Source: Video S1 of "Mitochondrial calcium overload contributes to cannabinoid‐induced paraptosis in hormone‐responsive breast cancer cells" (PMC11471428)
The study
The authors treat MCF7 cells, a hormone-responsive human breast cancer line grown as a flat culture, with a fixed-ratio mixture of four phytocannabinoids (THC, CBG, CBN and CBD, dissolved in DMSO), and test how the cells respond and by what mechanism.

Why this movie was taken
It is part of the basic description of cell morphology during treatment with the mixture. It is label-free transmitted-light time-lapse in grey, with no fluorescent marker; the paper names a CytoSMART Lux2 live-cell imager for similar recordings. Two fields are shown side by side. The panels are not labelled; probably the left is a control (untreated or DMSO vehicle) and the right is cells with the mixture, but this is not stated. The dose is not given for this movie; the study used 27, 33 and 39 µM total cannabinoid. The printed clock runs from 0 h to 22 h 45 min, with distinct frames probably about 15 min apart. Scale bar 100 µm in each panel.

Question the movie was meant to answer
Does the appearance of the cells change over about a day with the cannabinoid mixture, compared with the other panel, and if so how and when?

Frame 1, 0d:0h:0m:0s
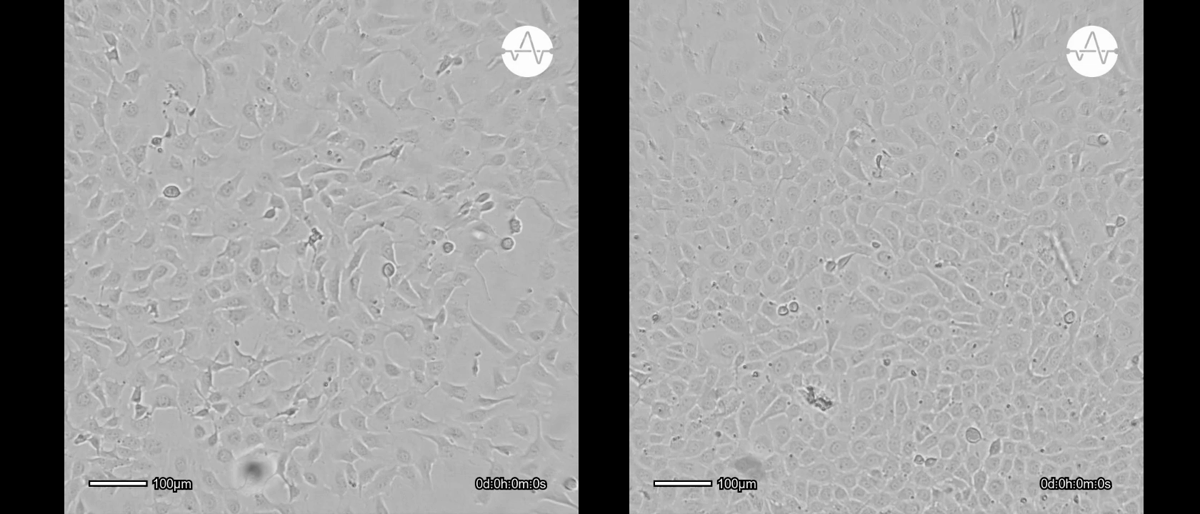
MCF7 cells are luminal breast cancer cells that still behave as an epithelium: E-cadherin junctions join neighbours into a flat sheet, integrins and actin hold each cell spread on the plastic, and estrogen receptor signalling helps drive division. Shape therefore reports health, since a cell that loses adhesion, volume control or membrane integrity rounds, shrinks or swells, and its refractive edge changes. The four cannabinoids are lipophilic and could act through receptors, ion channels, mitochondria or membranes; morphology alone cannot say which.

At clock zero, the right-hand culture is a nearly closed sheet of polygonal, thinly spread cells, with oval nuclei and distinct nucleoli showing through them, and a few very large, flat cells among the others. Most cells there look viable. The few round, refractile cells, including an adjacent pair, could be recently divided, loosely attached or dying, and the dark clump is probably dead-cell debris.

The left-hand culture already differs: its cells are sparser, more angular and spindle-shaped, with bare substrate between them. That could reflect lower seeding density, incomplete spreading or an early response to treatment. Because panel identity is only presumed, each culture is best judged against its own start.

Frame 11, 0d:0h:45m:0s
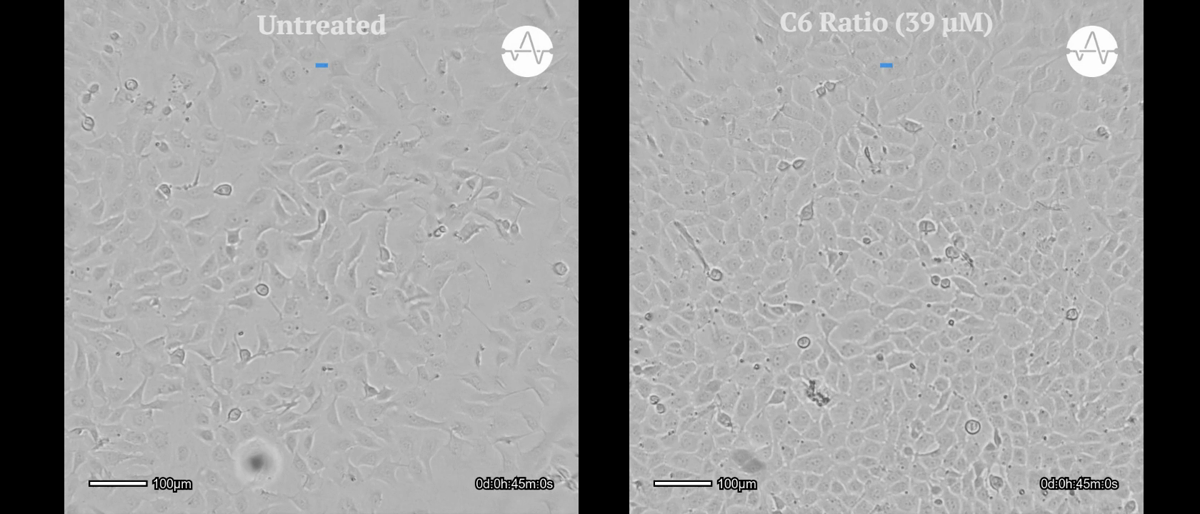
The panels now carry labels that settle the comparison: the sparser culture is untreated, so its angular start was not a drug response, and the sheet is receiving 39 µM of the mixture.

The untreated cells are dividing briskly. At least four round cells have become small touching pairs by 30 min, and most of these daughters are flattening by 45 min, as expected for mitotic rounding, cytokinesis and re-adhesion. Their neighbours look paler, but the whole field lost contrast in one 15 min step while cell outlines stayed similar, so a focus change explains this better than settling or spreading.

The treated cells still hold a polygonal sheet, without general shrinkage or detachment. The pair seen at clock zero flattens, favouring newly divided daughters, and at least four other round cells become pairs by 45 min, so division continues. Cell borders look sharper, probably also through focus. More treated cells are round by 45 min, which could be mitosis or early loss of adhesion; whether these cells re-spread will distinguish them.

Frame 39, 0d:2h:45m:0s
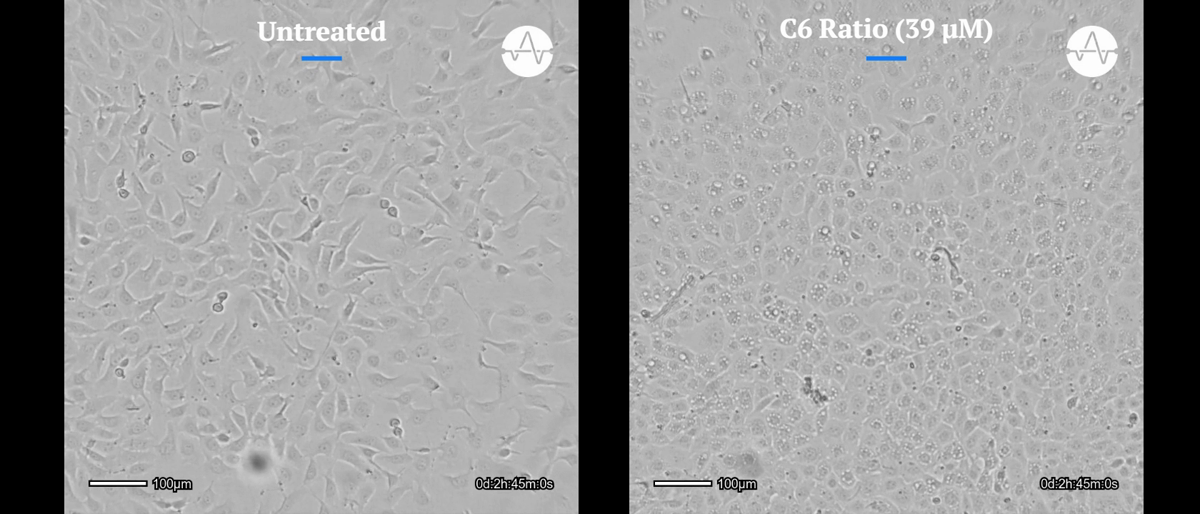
The treated cells begin filling with vacuoles, the first clear departure from their own start. A few cells already hold clusters of tiny vesicles at 1 h 45 min; by 2 h many have beaded cytoplasm around the nucleus, and by 2 h 45 min many hold round, refractile vesicles. Some cells have few or none, so the response is uneven. The cells remain attached and polygonal, which argues against the shrinkage and blebbing typical of apoptosis. Dilated ER or mitochondria, as in paraptosis, swollen endolysosomes, macropinosomes or lipid droplets could each look like this without a marker.

The earlier rounding now looks largely mitotic: one round treated cell becomes a pair by 1 h and flattens by 1 h 15 min, and a large cell that had been round since clock zero divides by 1 h 15 min. More pairs form at 1 h 45 min and 2 h, when vacuoles are already appearing, so early vacuolation does not at once block division.

Untreated cells keep changing shape, migrating and dividing, with one round cell splitting between 2 h and 2 h 15 min, and show no comparable vacuolation.

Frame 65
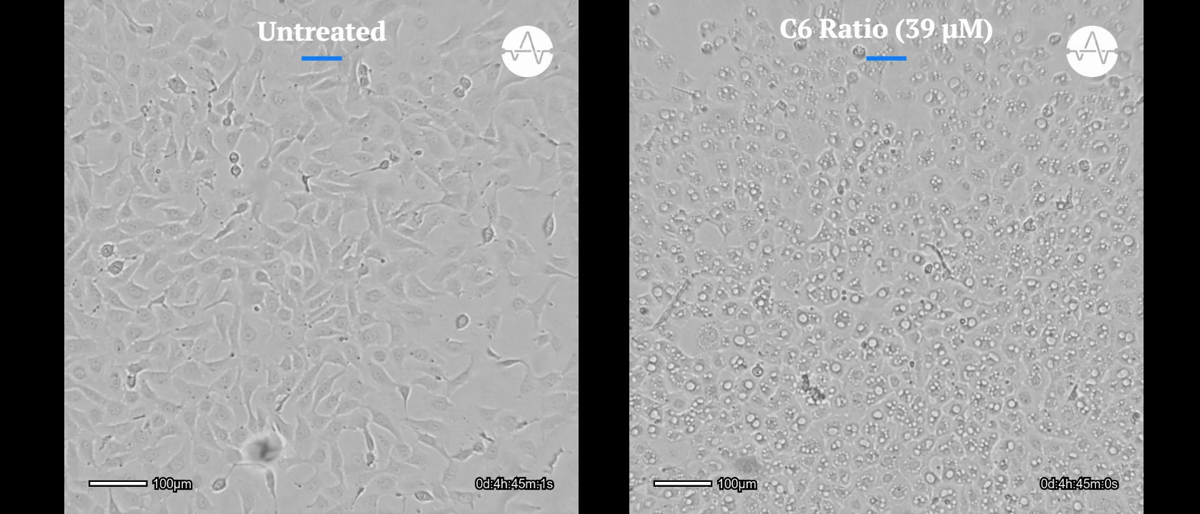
The treated cells' vacuolation turns from patchy to nearly universal, and individual vacuoles enlarge. By 3 h 30 min most of the sheet contains refractile vesicles. By 4 h to 4 h 45 min many cells hold larger, sharply rimmed vacuoles, some apparently dominated by a single one, although nuclei and rounded cells can be hard to tell from them. Growth this fast probably reflects water entry into membrane compartments, fusion between them, or both. It makes lipid droplets less likely, but does not separate ER or mitochondrial swelling from endolysosomes or macropinosomes. Classical lysosomal trapping of weak bases is a poor fit, since these cannabinoids are not basic amines. The sheet stays in place without mass detachment, so the cells are distended inside while adhesion largely holds.

Untreated cells keep migrating and cycling. One rounds by 3 h 30 min, forms two daughters by 3 h 45 min that flatten by 4 h, and another splits between 4 h 30 min and 4 h 45 min. Comparable divisions are no longer clear among the treated cells, though vacuoles could hide them.

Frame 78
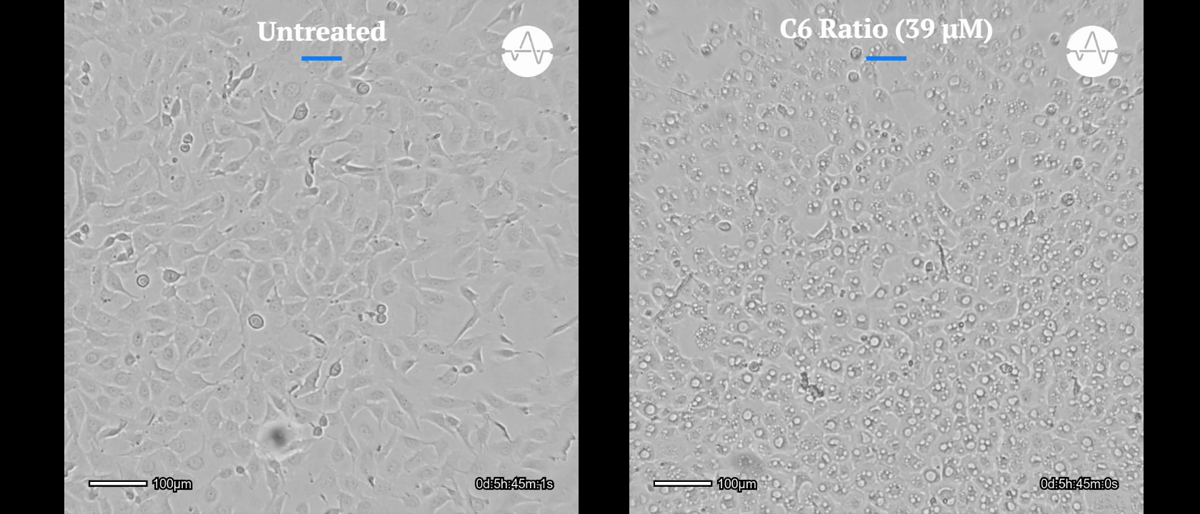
The treated cells move from rapid vacuole formation to a plateau, and the first small breaks in the sheet appear. Nearly every cell was vacuolated at 4 h 45 min, and vacuole number and size change little by 5 h 45 min, so water entry is probably nearing balance with membrane supply and tension. A few very large, flat cells carry many smaller vacuoles.

From about 5 h an angular, vacuole-filled cell near the middle of the sheet draws back from its neighbours and leaves a small pale space with a sharp, curved rim; another space is clear beside a nearby strand of debris. One cell close by is round by 5 h 45 min. Contraction now probably exceeds adhesion at a few weak points. The rest of the sheet stays in place without widespread blebbing, and I see no clear division among treated cells.

Untreated cells provide the contrast. The round cell seen at the sparse edge at 4 h 45 min is two daughters by 5 h, which elongate and separate by 5 h 15 min. Another cell rounded at 5 h 30 min is a pair by 5 h 45 min. Cell-cycle progression and motility remain intact there, without vacuoles.

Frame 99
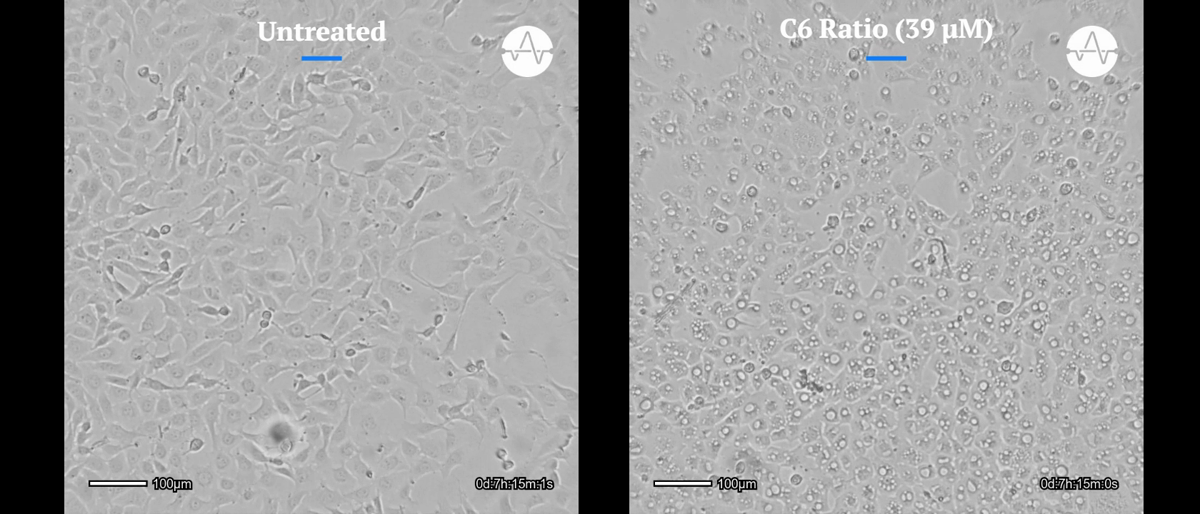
The treated cells stay vacuolated while a few collapse at the edges of the first gaps. Beside the central space, the angular cell that bordered it contracts at about 6 h, blebs vigorously from 6 h 15 min to 6 h 45 min, and is a compact, lumpy body by 7 h 15 min. It was filled with vacuoles and attached before this, so it is losing adhesion while its cortex contracts violently; it is not rounding smoothly as for mitosis. Two other cells to one side of the gap are round from 5 h 45 min and 6 h 15 min and stay so.

Pale, sharply bordered spaces grow in the upper half of the sheet, and a second one opens next to the central space by 7 h. Cells there are probably retracting as adhesion or cortical tension changes. Most cells remain attached, vacuole content changes little, and blebbing is confined to single cells. I can identify no clear division among them.

Untreated cells keep completing mitosis. One is round with a dark central band, possibly a metaphase plate, at 6 h 45 min, becomes two touching daughters by 7 h and starts re-spreading by 7 h 15 min, so spindle function, cytokinesis and re-adhesion remain intact.

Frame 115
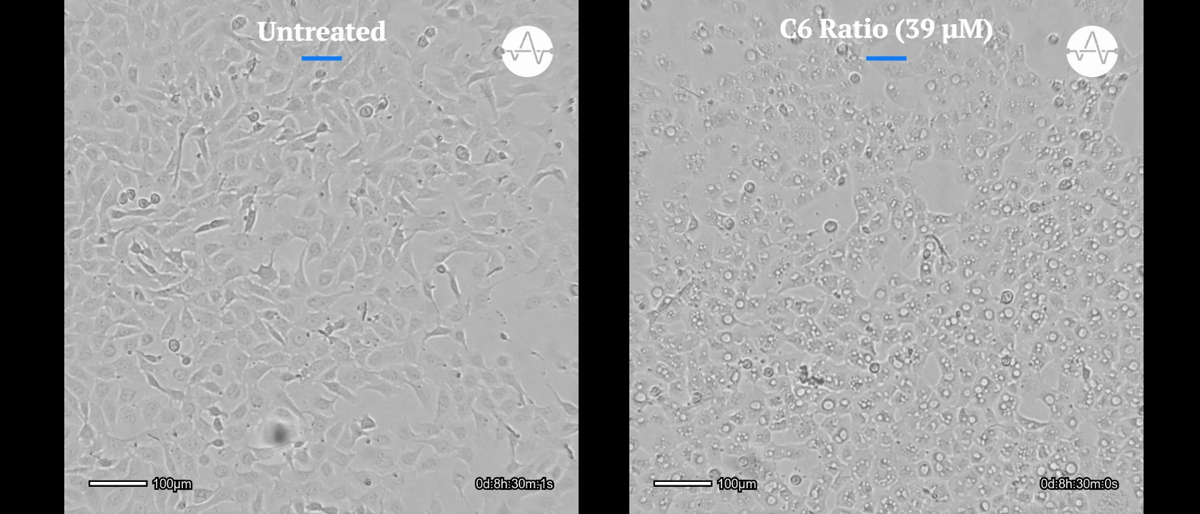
The treated sheet continues to lose cohesion. The cell that blebbed beside the central space smooths into a refractile sphere by 7 h 30 min and stays round through 8 h 30 min. Its history of contraction and blebbing favours failed adhesion over mitotic rounding. Farther into the denser region an angular cell rounds more slowly; for that one, mitotic delay remains possible.

The second space roughly doubles, from about 3,000 to 6,000 µm² between 7 h 15 min and 8 h 30 min, and other pale spaces become clearer near the sheet's edges, with a first small one in the lower, denser region. Cells bordering them probably pull back as cortical tension outcompetes weakened adhesion, although very thin lamellae could still cover part of this area. Vacuoles persist without further enlargement, so spreading and membrane swelling now follow different time courses. Widespread blebbing or detachment is still absent.

Untreated cells keep cycling: one round at 7 h 45 min is a pair by 8 h that elongates by 8 h 15 min, and a new cluster of paired round cells is present at 8 h 30 min.

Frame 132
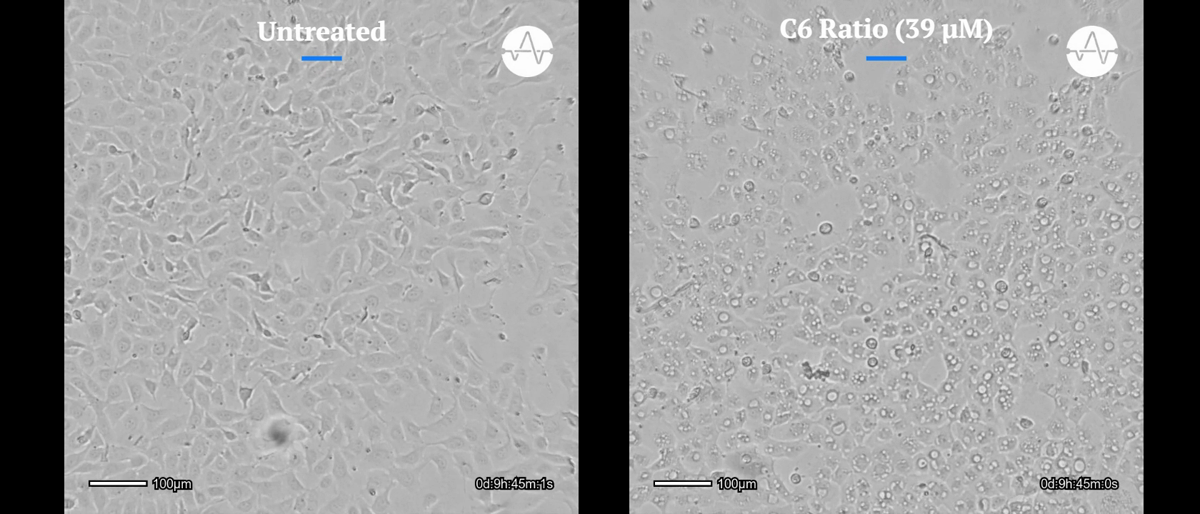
The treated cells remain vacuolated and mostly attached, but gaps keep opening and rounded cells do not recover. The central space enlarges from about 3,000 to 5,000 µm², and a new one opens in the lower, denser region: a cell at its rim is drawn into a dark crescent by 9 h and a compact body by 9 h 30 min to 9 h 45 min, as though its anchors gave way one side at a time.

The cell in the central space stays round and undivided, and so does a neighbour across the space. Untreated round cells usually divide and start re-spreading within 15 to 45 min, so this persistence favours lost adhesion over normal mitosis. Lower in the sheet, two round cells now adjoin where one was clear at 8 h 30 min. The second was a separate attached cell that contracts and becomes lumpy at 8 h 45 min to 9 h before rounding, so this is another collapse and not a division. The vacuoles show no further growth.

Untreated cells pass through a burst of divisions. Several round cells and pairs stand out at 9 h, including a cluster of four, and most pairs elongate by 9 h 30 min and flatten by 9 h 45 min, restoring a flatter, more continuous layer.

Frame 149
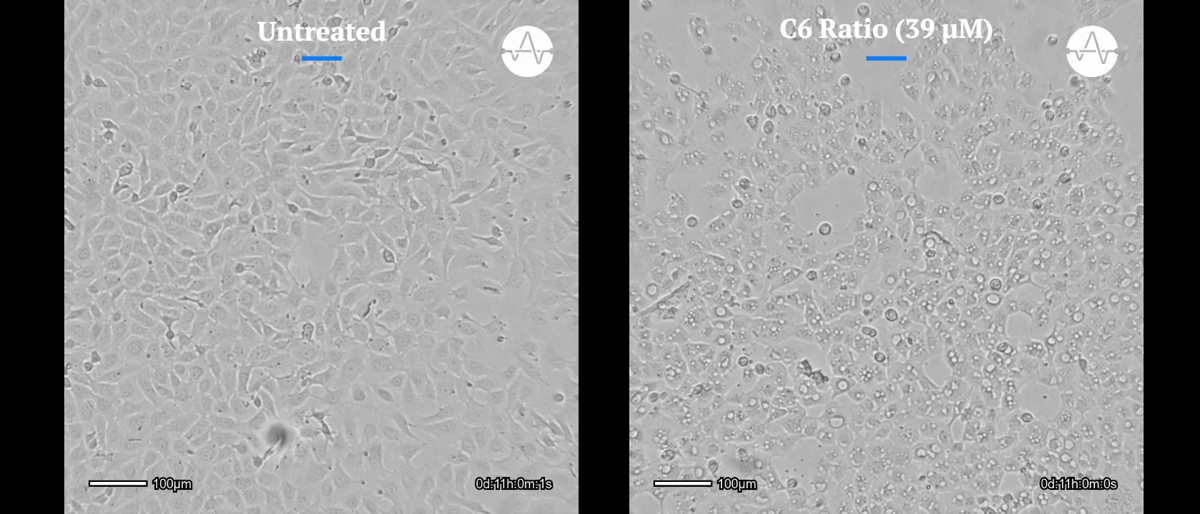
The treated sheet keeps losing anchorage, with breaks now spread through its denser region. A new sharp-edged space is present there by 10 h 15 min, and another opens at the lower edge by 10 h 30 min to 11 h, while the central space grows to about 7,000 µm². Cells around these spaces are probably pulling back under actomyosin tension as their contacts and substrate anchorage weaken. Not every gap grows: the second space beside the central one shrinks to about 3,000 µm² as vacuolated neighbours spread into it, so some treated cells can still crawl.

More cells are round and dark-edged by 11 h, especially in the upper half, and the one in the central space has stayed round for over three hours. Failing adhesion explains this better than normal mitosis, although some cells could be arrested. Most cells remain attached and vacuolated, without widespread blebbing, so death is not yet established.

Untreated cells keep dividing on a normal schedule. One retracts its edges at 10 h, is round at 10 h 15 min, forms two elongating daughters by 10 h 30 min, and these spread by 10 h 45 min. Rounding there is therefore brief and reversible.

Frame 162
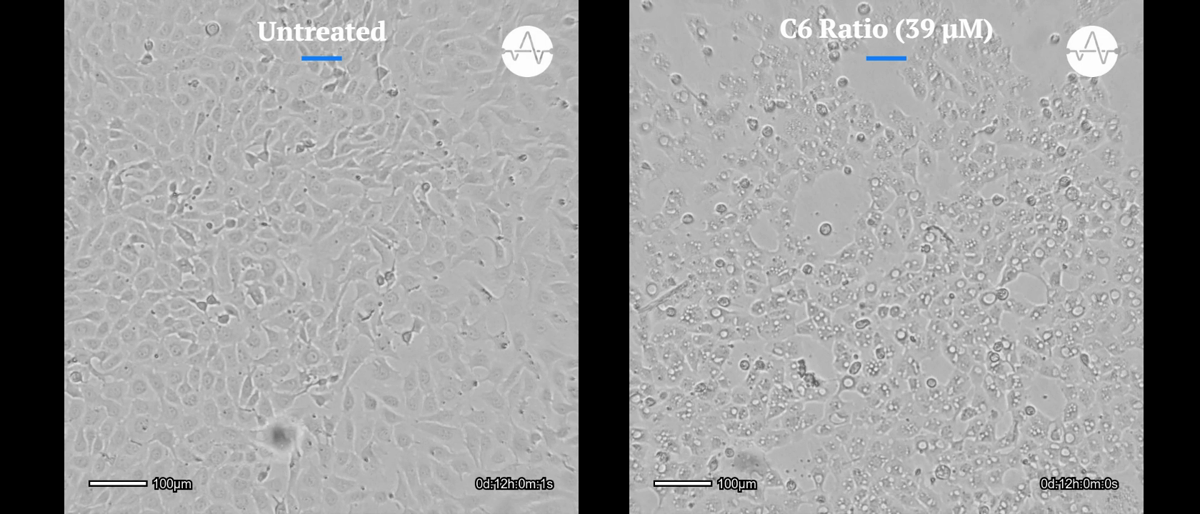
The treated cells keep retracting, but at least one still divides, so the cell cycle has not stopped throughout the sheet. A cell that rounded about an hour earlier becomes two touching daughters by 11 h 15 min. They stay round through 11 h 45 min and only look paler, perhaps starting to flatten, by 12 h. Both the rounded stage and the re-adhesion are slower than in most untreated divisions, which suggests that mitosis and adhesion are delayed while cytokinesis still works, though it is only one pair.

Loss of anchorage is clearest beside the lower space, where a cell narrows to a dark spindle by 11 h 30 min and is a small round body by 12 h, leaving a wider gap. Farther up, cells open another sharply bordered space as neighbours pull apart, probably under actomyosin tension. The cell in the central space has now stayed round for over four hours. Most others remain attached and vacuolated, without widespread blebbing.

Untreated cells keep dividing: at least one round at 11 h 45 min is an angular, re-spreading pair by 12 h, while their layer becomes more continuous.

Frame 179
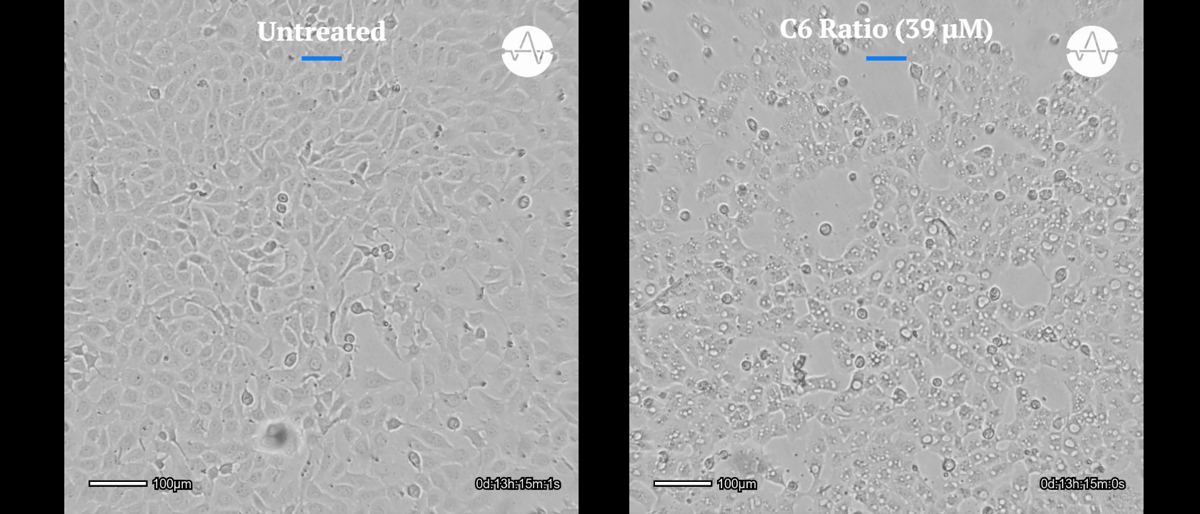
The treated cells continue detaching one by one at the free edges. An angular cell beside the open space on the denser side pulls in its contacts and becomes a tailed, teardrop-shaped body by 13 h to 13 h 15 min, and the narrow cell at the lower space shortens and rounds by 13 h. The space beside the teardrop widens modestly, and others sharpen in the upper sheet, probably because a cell at an open edge has fewer neighbours and substrate contacts to resist its own contraction.

Another treated cell rounds at about 12 h 30 min to 12 h 45 min but looks lumpy and irregular by 13 h 15 min. Blebbing or collapse is possible, and so is abnormal division, so this single cell does not establish death. The long-rounded cell in the central space is unchanged, now past five hours, and vacuoles persist without further clear growth.

Untreated cells enter another burst of mitosis: one round at 13 h is a pair by 13 h 15 min. Several others are round or tapered, and small spaces open beside some of them, so gaps alone are not specific to treatment.

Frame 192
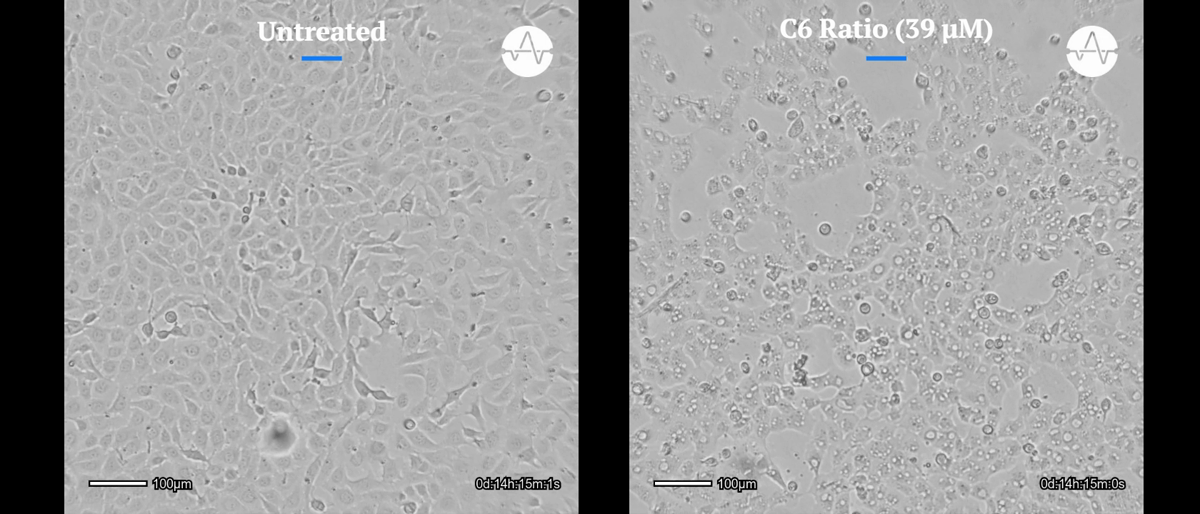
The treated sheet comes apart further, and at least one detaching cell now fragments or blebs. The teardrop-shaped cell at the space on the denser side loses its tail and rounds by 13 h 30 min, is two-lobed at 13 h 45 min, and is an irregular, knobbly cluster by 14 h 15 min that does not flatten. Two unequal, knobbly lobes fit blebbing or fragmentation better than division, though shape alone cannot name a death pathway.

Between 13 h 15 min and 14 h 15 min the spaces on the denser side and in the upper outer part of the sheet enlarge clearly, the central one slightly, and another grows near the lower edge. Cells at these borders are probably retracting under actomyosin tension, with fewer contacts left to share the load. More round cells gather beside the lower space, while the long-rounded central cell stays undivided past six hours. Vacuoles persist.

Untreated cells continue their mitotic burst. One round at 13 h 45 min, with a band probably marking aligned chromosomes, is an angular pair by 14 h. One cell rounded by 13 h 30 min remains undivided, and a gap sharpens here too, so neither feature alone is treatment-specific.

